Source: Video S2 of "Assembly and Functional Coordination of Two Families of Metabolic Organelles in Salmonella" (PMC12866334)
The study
The authors engineer Salmonella enterica serovar Typhimurium LT2, which natively makes 1,2-propanediol utilisation (Pdu) bacterial microcompartments (BMCs), to also make α-carboxysomes (α-CBs) from Halothiobacillus neapolitanus. They examine how these two kinds of protein-shelled organelle assemble and behave in one cell.

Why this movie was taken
To track individual BMC foci in live cells on agar pads at 37°C by lattice SIM. Four stacked greyscale panels, as labelled: Alpha-CBs; Pdu BMCs; Hybrid BMCs-CbbL-mCherry; Hybrid BMCs-PduE-sfGFP. The last two are cells making both systems plus the carboxysome-positioning proteins McdAB, viewed by the α-CB cargo tag (CbbL-mCherry) or the Pdu cargo tag (PduE-sfGFP). The top two presumably use the same respective tags; whether McdAB is also present in the α-CB panel is not stated for this movie. White signal is the fluorescent tag; circles mark BMC foci, coloured lines their tracked paths. One frame per minute, clock 0 to 59 min. Scale bars 2 µm; the top panel is at a different magnification.

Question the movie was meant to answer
How do the foci move within the cell over an hour, and does their movement differ between the four panels?

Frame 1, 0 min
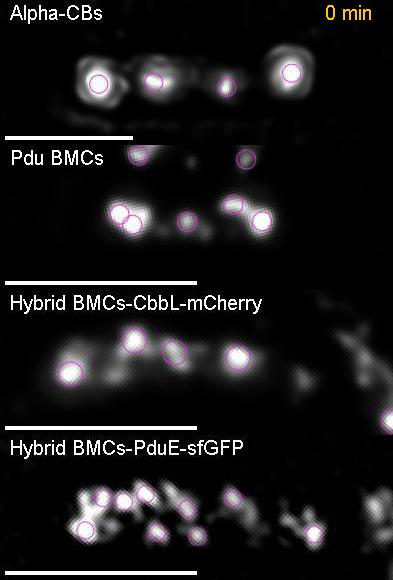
Each Salmonella cell here carries protein-shelled organelles, seen through their tagged enzymes. α-Carboxysomes package Rubisco, whose large subunit is CbbL, with carbonic anhydrase to concentrate CO2 around it. Pdu BMCs package the diol dehydratase containing PduE and confine the toxic propionaldehyde it makes. Such large bodies diffuse slowly through crowded cytoplasm, and the nucleoid tends to push them toward the poles. In native carboxysome hosts, McdA, a ParA-type ATPase on the nucleoid, and McdB, its partner on the carboxysome, counter this by forming gradients that spread carboxysomes out. The tracks will test whether foci wander, stay put or are actively positioned, and whether the two cargoes behave alike in hybrid cells.

At the start, most cargo is already condensed into foci. The α-carboxysome foci form a row about 3 µm long with the heaviest signal at its ends, probably near the poles; the rings around them are likely reconstruction artefacts, not shells. Pdu BMCs pair up at both ends of their row with one weaker focus between, suggesting polar clustering. Hybrid CbbL occupies a few separated foci amid hazier signal, whereas hybrid PduE forms many small, crowded foci, some linked. A bright focus may hold several BMCs, and one frame cannot reveal motion.

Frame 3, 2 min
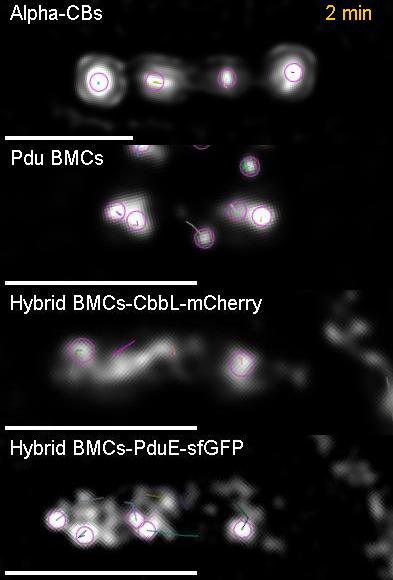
The organelles already differ in mobility. The α-carboxysome foci barely leave their starting points, as expected if large bodies or clusters are confined by crowded cytoplasm and the nucleoid. The paired Pdu BMCs likewise only jitter at the row's ends, but the lone, weaker focus between them slips roughly 0.25 µm sideways and toward one end, mostly in the second minute. A single small BMC probably escapes local caging more easily than a cluster, although a fainter focus lay near this end point at the start, so the identities may have swapped.

Hybrid cells rearrange more. Two neighbouring CbbL foci, at the cell end and next to it, each shift about 0.25 µm in the first minute. The end one then nearly stops, while the two middle foci give way to a continuous curved band. Those carboxysomes have probably moved close together, or moved during acquisition and blurred; shell disassembly is a less likely reading. Hybrid PduE foci reshuffle every minute, and fewer remain tracked, so individual identities are uncertain. McdAB could be driving this restlessness, but smaller BMCs diffusing freely would look similar over two minutes.

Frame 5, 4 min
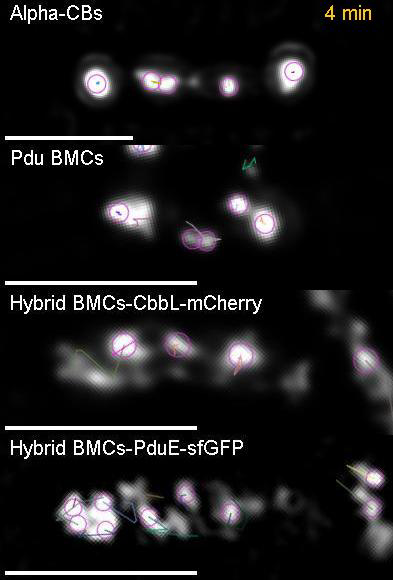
The hybrid cell's CbbL cargo separates again from the curved band into distinct foci, which supports crowding or motion blur over shell disassembly. By 4 min, three foci sit roughly 0.6 µm apart, while haze remains near one end. McdAB could produce such spacing, but one arrangement cannot show active positioning. The end focus jumps about 0.4 µm inward in the third minute; its next step is uncertain because another track reaches the same bright focus. PduE foci keep reshuffling, and several are now crowded at one end, so hybrid Pdu cargo is mobile without being evenly spread.

In the Pdu-only cell, the weak lone focus moves outward, then turns back and lies beside a second weak focus. This reversal suggests random wandering rather than directed transport. The end foci stay largely in place. The α-carboxysomes also remain anchored or caged. One inner focus resolves into two, but the whole α-carboxysome image sharpens abruptly at 3 min, losing its rings and haze, so two neighbours that were already there have probably just become distinguishable.

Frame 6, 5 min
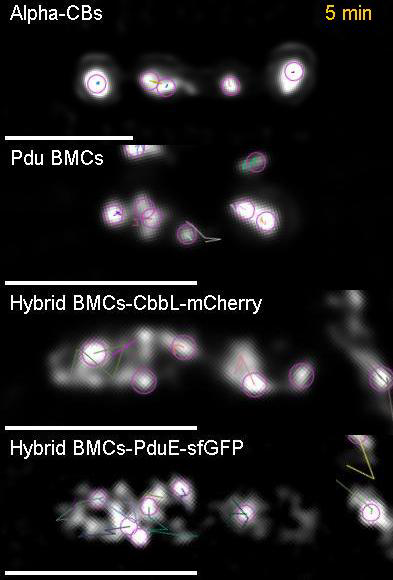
The hybrid cells undo their arrangements within a minute. CbbL's roughly 0.6 µm spacing does not last: the tracked end focus appears about 0.3 µm nearer that end, though converging tracks leave its identity uncertain. The far focus shifts a similar distance sideways and leaves haze behind, probably because a cluster split or the carboxysomes moved during acquisition. New foci stand out where there was only haze, more likely existing carboxysomes gathering or entering focus than assembling anew. PduE's crowd at one end also loosens, and its brightest foci now lie farther inward, so that cluster was transient. McdAB could keep breaking up clusters, but free diffusion would too.

In the Pdu-only cell, the merged mass at one end resolves into two foci about 0.35 µm apart, so polar clusters can loosen without leaving their end. One of the two weak middle foci is no longer distinct and may have merged or left focus. The α-carboxysomes still barely move, consistent with caging.

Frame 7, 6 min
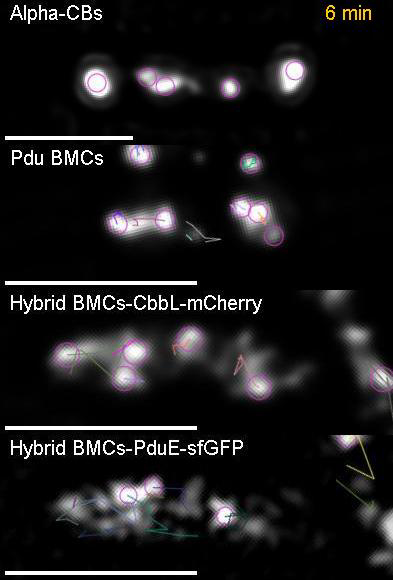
The hybrid cell's CbbL cargo changes partners again. Where two tracks had met on one bright focus, two foci now lie about 0.7 µm apart, one nearer the cell end and one farther in. Probably two carboxysomes, or clusters, came together briefly and separated, although a neighbouring focus could have moved into the inner position. The far tracked focus shifts less than 0.1 µm, so mobility varies even within this cell. Hybrid PduE's brightest foci now lie along the opposite side, and one farther in moves about 0.2 µm toward them. Many others dim, probably leaving focus. McdAB could drive this exchange, but the steps show no consistent direction.

In the Pdu-only cell, the inner member of one end pair sits about 0.15 µm farther inward, still joined to its partner by signal. A weaker third focus emerges beside the other pair, while the lone middle focus almost disappears. Clusters thus stretch without dispersing. The α-carboxysomes still only jitter, by less than 0.1 µm.

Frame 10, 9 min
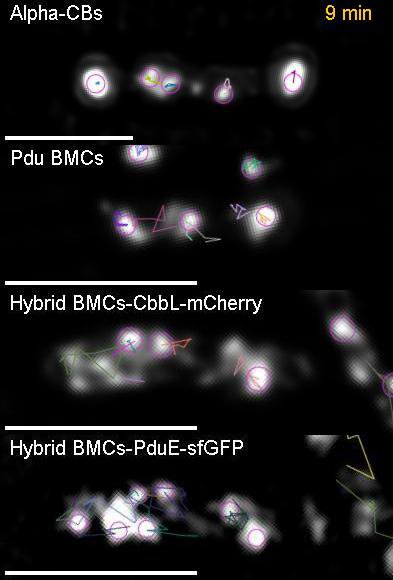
The Pdu-only cell now shows that polar clusters can lose members, so my earlier reading that they only stretch was too strong. One end pair's inner BMC wanders sideways and back, then appears about 0.4 µm farther inward by 9 min, in its largest step; a weak focus was already near there at 8 min, so the identities may have swapped. The other pair draws together and merges. Such mixed directions fit caged diffusion with occasional escape.

In the hybrid cell, CbbL's end focus breaks into several dim patches, while a midcell focus closes to about 0.3 µm from its neighbour. The far one hops inward about 0.2 µm, then partly returns. PduE cargo is scattered at 7 min but gathers into bright masses at 8 and 9 min in different places, so clustering is brief. McdAB might loosen the clusters, but no even spacing emerges. Most α-carboxysomes move only about 0.1 µm, with a larger shift inside one end cluster.

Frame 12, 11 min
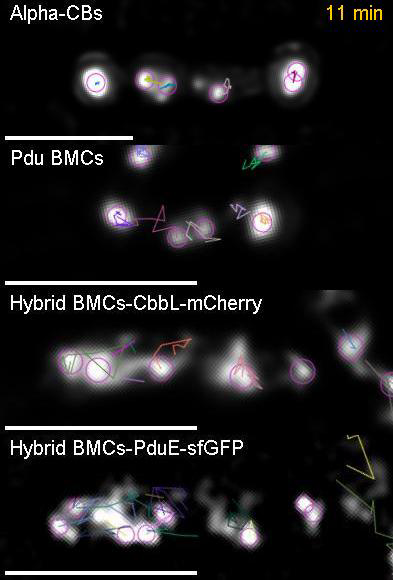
The Pdu-only cell shows that its bright middle focus at 9 min was two BMCs overlapping. By 10 min it resolves into two dimmer foci, which lie about 0.3 µm apart a minute later. That supports encounter and separation over fusion, and it fits the two tracks that had met there. A weak BMC also shows beside one end pair at 10 min and is gone by 11, probably merged or out of focus.

Hybrid CbbL again gathers and disperses faster. The midcell pair merges at 10 min, then a single focus continues across the cell width, about 0.25 µm in total. At the end, the dim patches condense into one bright focus, then two. The far focus hops about 0.2 µm inward. PduE's two masses at 10 min spread into a row. Foci also appear beyond the far focus with both tags, possibly cargoes travelling together. McdAB-driven dispersal remains possible, but nothing persists long enough to separate it from diffusion.

The α-carboxysomes stay caged, shifting under 0.1 µm.

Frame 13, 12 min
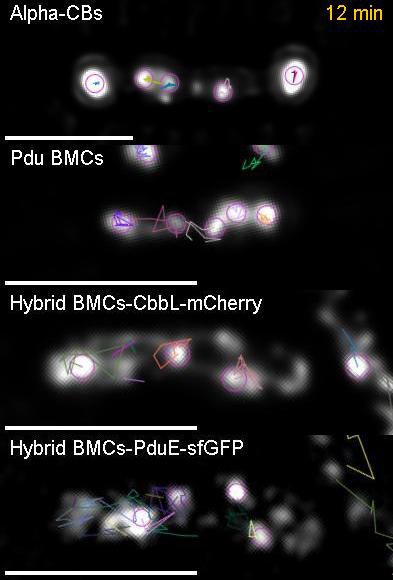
The clearest step comes from the hybrid cell's midcell CbbL focus, which reverses by about 0.2 µm toward where it was minutes earlier. If the two hybrid panels show the same cell in register, a PduE focus sits at nearly the same place before and after this step. The two cargoes are therefore probably travelling together, in touching organelles or a shared shell, though one step is thin evidence. Elsewhere CbbL keeps rearranging: one focus gives up signal to a dim neighbour across the cell, and another smears into an arc, probably through movement during acquisition. PduE's end row fades while one focus farther in becomes bright, more likely gathering or refocusing than assembly.

In the Pdu-only cell, the merged end cluster resolves again into two BMCs about 0.3 µm apart, so that merger was also overlap. The middle pair spreads to about 0.4 µm, with one member nearing this cluster.

The α-carboxysomes stay caged, while two foci in one end cluster are now tracked as one. McdAB's contribution remains unresolved.

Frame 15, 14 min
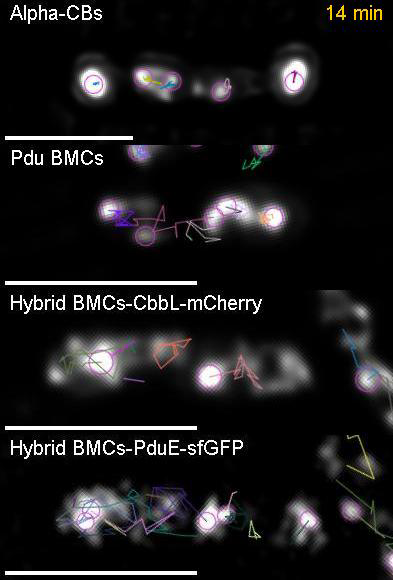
Both cargoes in the hybrid cell, assuming the two panels are registered, rearrange together around midcell, which strengthens the case for joint travel. The CbbL and PduE foci I compared at 12 min still coincide at 13 min and both fade by 14. Meanwhile bright foci of both tags appear at the same new site, within about 0.05 µm. The trackers give that site different origins, so CbbL's 0.3 µm step toward it may be an identity swap. Matching is incomplete, because the brightest end foci lie about 0.2 µm apart. Touching or shared shells remain possible. Two CbbL end foci also combine into one, probably by overlapping.

In the Pdu-only cell, the weak middle BMC appears about 0.4 µm nearer one end by 13 min and stays there, while the opposite cluster's inner member swings inward and returns, although tracks may have swapped. This again resembles intermittent escape from caging.

The α-carboxysomes remain caged. No even spacing yet implicates McdAB.

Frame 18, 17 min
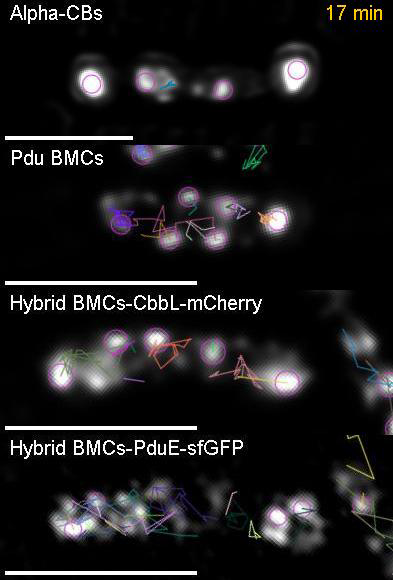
The Pdu-only cell disperses one of its end clusters, presumably without McdAB. The merged inner BMCs separate into three foci by 15 min, and by 17 min four middle foci stand 0.4-0.5 µm apart, two along each side of the cell. The outermost BMC stays put. The opposite end dims, so some BMCs may have mixed or left focus. Lying along the sides might reflect exclusion by the nucleoid. Loosening alone is therefore weak evidence for McdAB.

Hybrid CbbL breaks up at midcell, from one smeared focus at 15 min to three at 16. By 17 min, foci span the cell but are unevenly spaced. A roughly 0.5 µm track reaches the far end, though haze gathering there could explain it. PduE also vacates that midcell site by 17 min and brightens within about 0.15 µm of CbbL's far focus. Midcell CbbL foci overlie only faint PduE, so joint organelles probably carry variable cargo ratios.

The α-carboxysomes remain caged, with slight rearrangement inside clusters.

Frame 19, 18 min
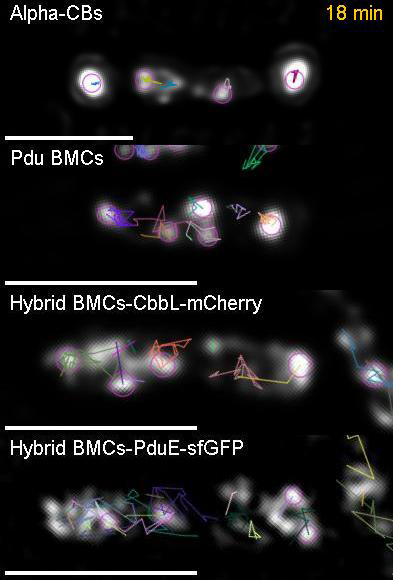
The hybrid cell gives its best example so far of shared travel, again assuming the two panels are registered. CbbL's midcell focus crosses toward the middle of the cell's width by about 0.27 µm, and PduE signal near its old site shifts almost in parallel, brightening and ending within about 0.05 µm of it. Attached organelles or a shared shell would explain this, although the brightening also permits PduE BMCs gathering there. Association is not universal: the far CbbL focus moves about 0.2 µm and lies between two PduE foci, matching neither. CbbL's apparent 0.45 µm jump across the cell could be an identity swap, since haze already lay near its destination.

In the Pdu-only cell, the spread-out arrangement lasts no longer than about a minute. One middle focus moves about 0.2 µm and brightens as its same-side neighbour disappears, probably by overlap. This reversal favours caged diffusion. The α-carboxysomes stay caged, with the largest shift, about 0.17 µm, inside an end cluster.

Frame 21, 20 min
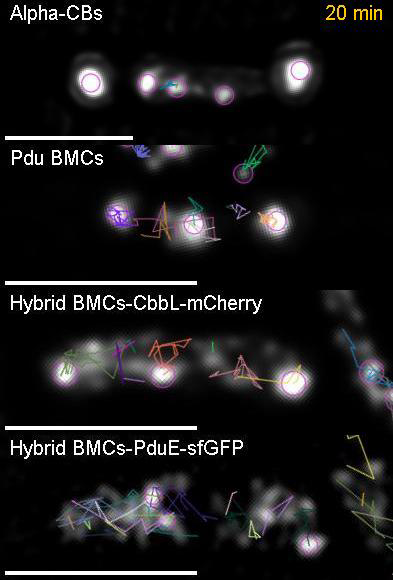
The hybrid cell shows both association and independence between its cargoes, if the panels are registered. At midcell, the matched CbbL and PduE foci shift together by about 0.15 µm toward the far end at 19 min, then back by 20, staying within about 0.1 µm of each other. Paired movement over consecutive minutes strengthens the case for attached organelles or a shared shell. At the ends the link fails. CbbL condenses from a broad smear into a bright focus at the near end, where PduE has faded. At the far end two CbbL foci combine, probably by overlapping, while bright PduE lies about 0.25 µm away.

The Pdu-only cell regathers its dispersed middle BMCs. One crosses the cell by about 0.3 µm at 19 min, and by 20 a single bright, wide mass remains, probably a cluster. Dispersal was therefore reversible, as wandering predicts.

The α-carboxysomes remain caged, apart from about 0.15 µm of rearrangement inside an end cluster.

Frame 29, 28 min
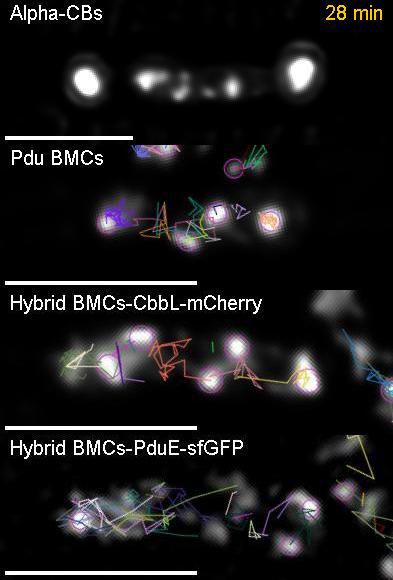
The hybrid cell's midcell organelle makes its longest excursion so far and carries both cargoes, if the panels are registered. CbbL lingers around its earlier site until 25 min, then moves about 0.5 µm toward the far end, half of it in the last minute. A dimmer PduE focus, tracked only part of the way, stays within about 0.1 µm of it throughout. This strengthens the case for attached organelles or a shared shell, though PduE brightness varies and end foci still match poorly. CbbL spreads into several foci along the cell at 22 min, loses that pattern a minute later, and by 28 min again shows five in a zigzag. McdAB could produce this broader distribution, but its gaps are uneven and it comes and goes.

In the Pdu-only cell, the middle mass separates into two BMCs, about 0.4 µm apart by 28 min, so it was a loose cluster. Both ends remain occupied.

The α-carboxysome cell is probably elongating. Its end clusters drift steadily apart in opposite directions, reaching about 3.35 µm against 3.2 µm at 20 min and 3.0 µm at the start, which growth carrying the poles outward explains better than active transport. Inner foci shift up to about 0.2 µm over eight minutes, so their confinement is loose.

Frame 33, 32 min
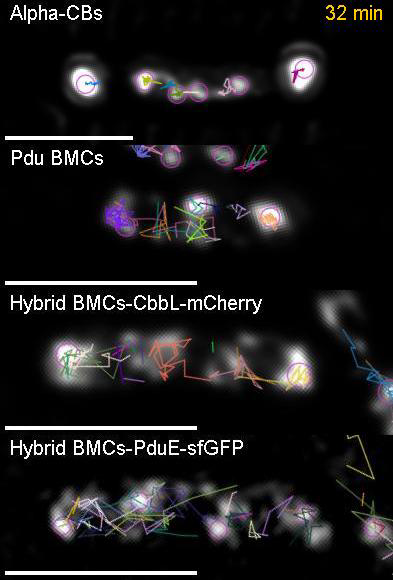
The hybrid cell undoes CbbL's broad distribution within two minutes, which weakens my 28 min suggestion that McdAB was producing it. At 29 min the two foci around midcell have vanished or dimmed, while one nearer the near end stays bright after crossing the cell width by about 0.3 µm. By 30 min that one has faded too, and by 32 the strongest CbbL signal is at both ends, with only haze between. Polar gathering is what nucleoid exclusion would favour, though carboxysomes leaving focus or moving during acquisition could also dim midcell.

The cargoes again travel together only in part, if the panels are registered. At 30 min both shift roughly 0.2 µm inward at the far end, where one CbbL and one PduE focus coincide, but as CbbL returns PduE dims. By 32 min a bright midcell PduE focus overlies only faint CbbL, so Pdu cargo can sit apart.

In the Pdu-only cell, the middle pair meets, separates by 31 min and leaves one bright focus by 32, while one end cluster opens across the cell width, most clearly at 30 min.

The α-carboxysomes stay caged, with inner shifts up to about 0.15 µm.

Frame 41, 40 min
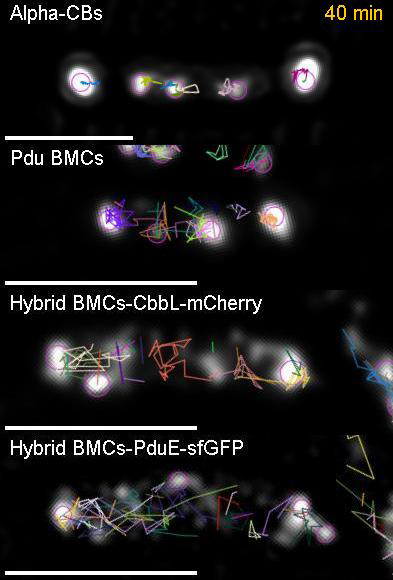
The hybrid cell keeps CbbL mostly toward its ends for eight minutes, with only haze or weak patches at midcell, so the polar gathering at 32 min was more than a passing fluctuation. Nucleoid exclusion is a likely cause, although fast or out-of-focus carboxysomes could contribute to the haze. The near-end CbbL cargo still roams about 0.5 µm inward and back, while the far-end mass resolves into two foci at 36 min, sends a bright focus about 0.2 µm inward at 38 and recombines.

If the panels are registered, PduE lies within 0.1 µm of one of those far-end foci at 36 min and again at the inward site at 38, so part of the far-end cargo appears to move as a unit. Elsewhere PduE appears to cross midcell by about 0.35 µm at 33 min with little CbbL, again indicating partly independent cargo.

In the Pdu-only cell, the bright middle focus lies on one side at 33 min, a second, weaker one stands about 0.35 µm away on the opposite side at 34, and a single mass lies between them and then toward the second side by 35-36. Two BMCs have probably met, although one crossing the cell would look similar. The opened end cluster closes.

Two inner α-carboxysome foci, initially about 0.3 µm apart, become one by 35 min, probably by overlapping. The end clusters keep drifting apart, from about 3.4 to 3.5 µm, as expected if the cell is still elongating.

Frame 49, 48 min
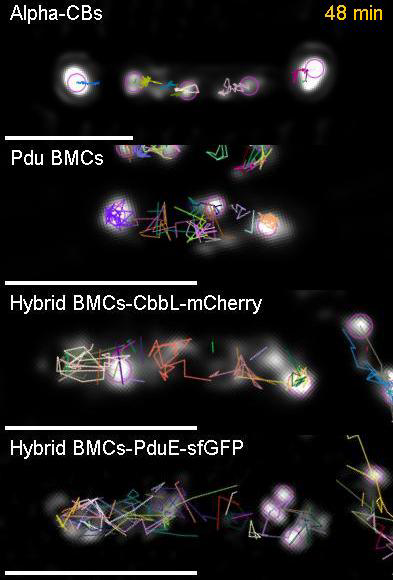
The hybrid cell shows that its polar CbbL gathering can loosen. Separate CbbL foci appear along one side around midcell at 41-44 min and then fade. The near-end cargo switches between the pole and inner sites for several minutes, then leaves one bright focus about 0.6 µm inward by 48 min and mostly haze at that end. The far-end mass opens into two foci at 41 min, recombines by 45, then extends inward again. Nucleoid exclusion may favour the ends without locking organelles there; McdAB could aid escape, but no even spacing follows.

By 44 min most PduE foci blur into haze, leaving one bright at the far end, while the cell's total PduE signal hardly changes. Later three sharp foci stand inward of the far end, so fast movement or focus loss explains the blurring better than bleaching. If the panels are registered, a midcell CbbL focus coincides with PduE at 41 min but not at 42, and two of the three late PduE foci lie within about 0.12 µm of CbbL signal. CbbL's inward near-end focus has only faint PduE, so association remains partial.

In the Pdu-only cell, the middle cluster disperses by 44-45 min, and a focus is bright on the opposite side by 48. One end cluster stretches inward at 46 min and then gathers again, so both ends stay occupied.

Inner α-carboxysomes shift up to about 0.2 µm, still loosely caged, while the end clusters separate further, from about 3.5 to 3.7 µm.

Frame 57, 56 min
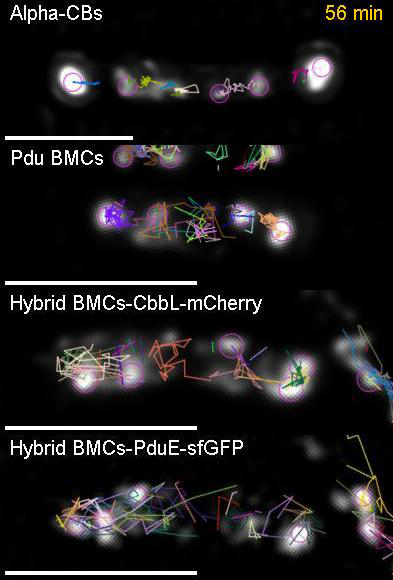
The α-carboxysome cell keeps elongating, to judge from its end clusters, which drift apart a little faster than before and now lie about 3.8 µm apart. The inner foci nearest each end also move outward, by roughly 0.1-0.2 µm, while the innermost hold their places. That graded spreading fits growth along the cell body carrying caged carboxysomes with it better than transport of the end clusters alone.

In the Pdu-only cell, the middle BMC travels about 0.6 µm toward one end between 49 and 53 min, then blurs there by 56. Another brightens near the opposite end, leaving midcell weak. The run is unusually persistent, but a random walk can produce one.

Hybrid CbbL regathers at the near pole by 53 min, then forms two foci about 0.5 µm apart. A side focus also emerges inward of the far cluster at 54 min and moves about 0.2 µm across the cell by 56. Polar accumulation thus remains reversible, with McdAB's role unresolved. PduE's three foci dissolve into haze by 53 min, then sharpen toward both ends. If the panels are registered, PduE lies within about 0.1 µm of one CbbL focus at each end at 56 min. The side focus appears with a bright PduE focus beside it at 54 but has lost it by 56, so the two cargoes can part within minutes.

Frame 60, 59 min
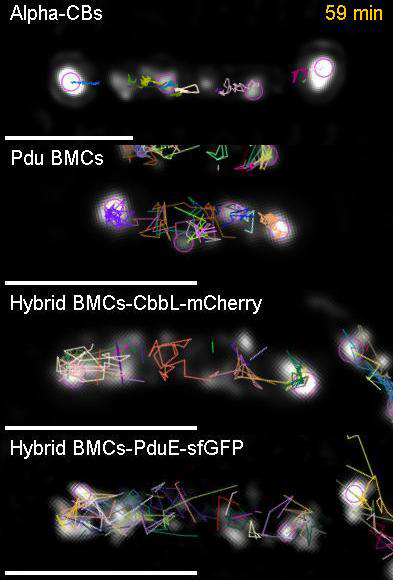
The hybrid cell ends the hour as it began, with cargo gathering and scattering within minutes. CbbL's two near-end foci rearrange at 57 min, one at the pole, then blur into a broad mass by 59. The far cluster opens across the cell width to about 0.3 µm at 57-58 min and recombines, while the side focus shifts about 0.15 µm. PduE scatters, then brightens at the near pole. If the panels are registered, CbbL's near-end mass lies between two PduE foci and its far focus overlies only dim PduE, so association stays partial.

In the Pdu-only cell, the blurred BMC near one end disappears as that cluster broadens at 58 min, probably by joining it; a weak midcell focus follows at 59. The α-carboxysome end clusters edge farther apart, to about 3.9 µm, with inner foci still loosely caged.

Over the hour, α-carboxysomes move least, Pdu BMCs mix caged ends with roaming middles, and hybrid cargoes move most. That could reflect McdAB, organelle size or cell differences; no even spacing lasts, and single cells cannot separate them.

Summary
Salmonella packages enzymes in protein shells, and these large organelles wander slowly through crowded cytoplasm, where the nucleoid probably favours the poles. The α-carboxysomes stay loosely caged: inner foci shift about 0.2 µm or less in most intervals, while the end clusters drift steadily from about 3.0 to 3.9 µm apart, probably as the cell elongates. Pdu BMCs keep both ends mostly occupied, while middle ones escape, meet and separate. They disperse into four middle foci by 17 min, regather by 20, and one travels about 0.6 µm during 49-53 min. In the hybrid cell, both cargoes rearrange almost every minute. CbbL spreads unevenly along the cell at 28 min, gathers toward the ends by 32, stays mostly there until 40, then loosens and regathers by 53. PduE repeatedly scatters and brightens. Mergers usually resolve again, so they are probably overlap or loose clustering, not fusion. McdAB could stir hybrid cargo, but no lasting even spacing appears.

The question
The movie answers this partly. Movement differs clearly in these cells: after one minute the pattern of foci correlates with itself at about 0.97 for α-carboxysomes (0.92 without the end clusters), 0.8 for Pdu BMCs, 0.65 for hybrid CbbL and 0.55 for hybrid PduE. α-Carboxysomes jitter and their ends separate slowly (0, 32, 59 min); Pdu BMCs combine confined ends with roaming middles (6, 17, 59 min); hybrid foci reshuffle fastest, with frequent steps of 0.2-0.5 µm (6, 17, 32 min). Most paths reverse, favouring caged diffusion over sustained transport. The cause remains open. The authors report polar α-carboxysome aggregates without McdAB, and *H. neapolitanus* lacking McdB forms them too (PMC12204374), so the α-carboxysome cell looks McdAB-free. Yet in the authors' Video S1, a cell with α-carboxysomes and McdAB holds its CbbL foci mostly away from the poles and changes little per minute (correlation about 0.93). McdAB alone therefore does not obviously explain the hybrid's fast reshuffling or its polar gathering. Essentially one cell represents each strain, the α-carboxysome cell elongates visibly more than the others, and PduE signal falls by about a fifth over the hour. Hybrid tracks, especially PduE's, are short and often ambiguous, so one-minute sampling may create false jumps.

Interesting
First, CbbL and PduE sometimes travel together, including a roughly 0.5 µm excursion by 28 min, but elsewhere separate. The two hybrid panels align within about 0.1 µm, and their minute-by-minute changes match modestly but well above chance, best in the same frame. This could mean touching organelles or shared shells with variable cargo ratios. Confidence in partial association is fairly high, but its cause is open and some signal leaking between channels is not excluded. Faster simultaneous two-colour imaging, single-tag controls and correlative cryo-electron tomography would test it.

Second, the α-carboxysome end clusters move apart almost symmetrically, and the inner foci nearest them spread outward too. Growth may carry polar clusters outward, giving each daughter a share without active partitioning. I am confident of the separation, less so of growth, and no division was seen. Membrane labelling through division, with and without McdAB, would test it.

Third, Pdu BMCs at the ends stay confined while middle ones, often dimmer, roam and sometimes lie along the cell's sides. In earlier work Pdu cargo and shell assemble at the poles, and without the shell protein PduK the BMCs stay there (PMC9132943), so the middle ones could be BMCs released from a polar assembly site. Cluster size and nucleoid exclusion could also set mobility. Confidence is low to moderate. Nucleoid staining, a PduK deletion, and mobility plotted against focus brightness at faster frame rates would test this.

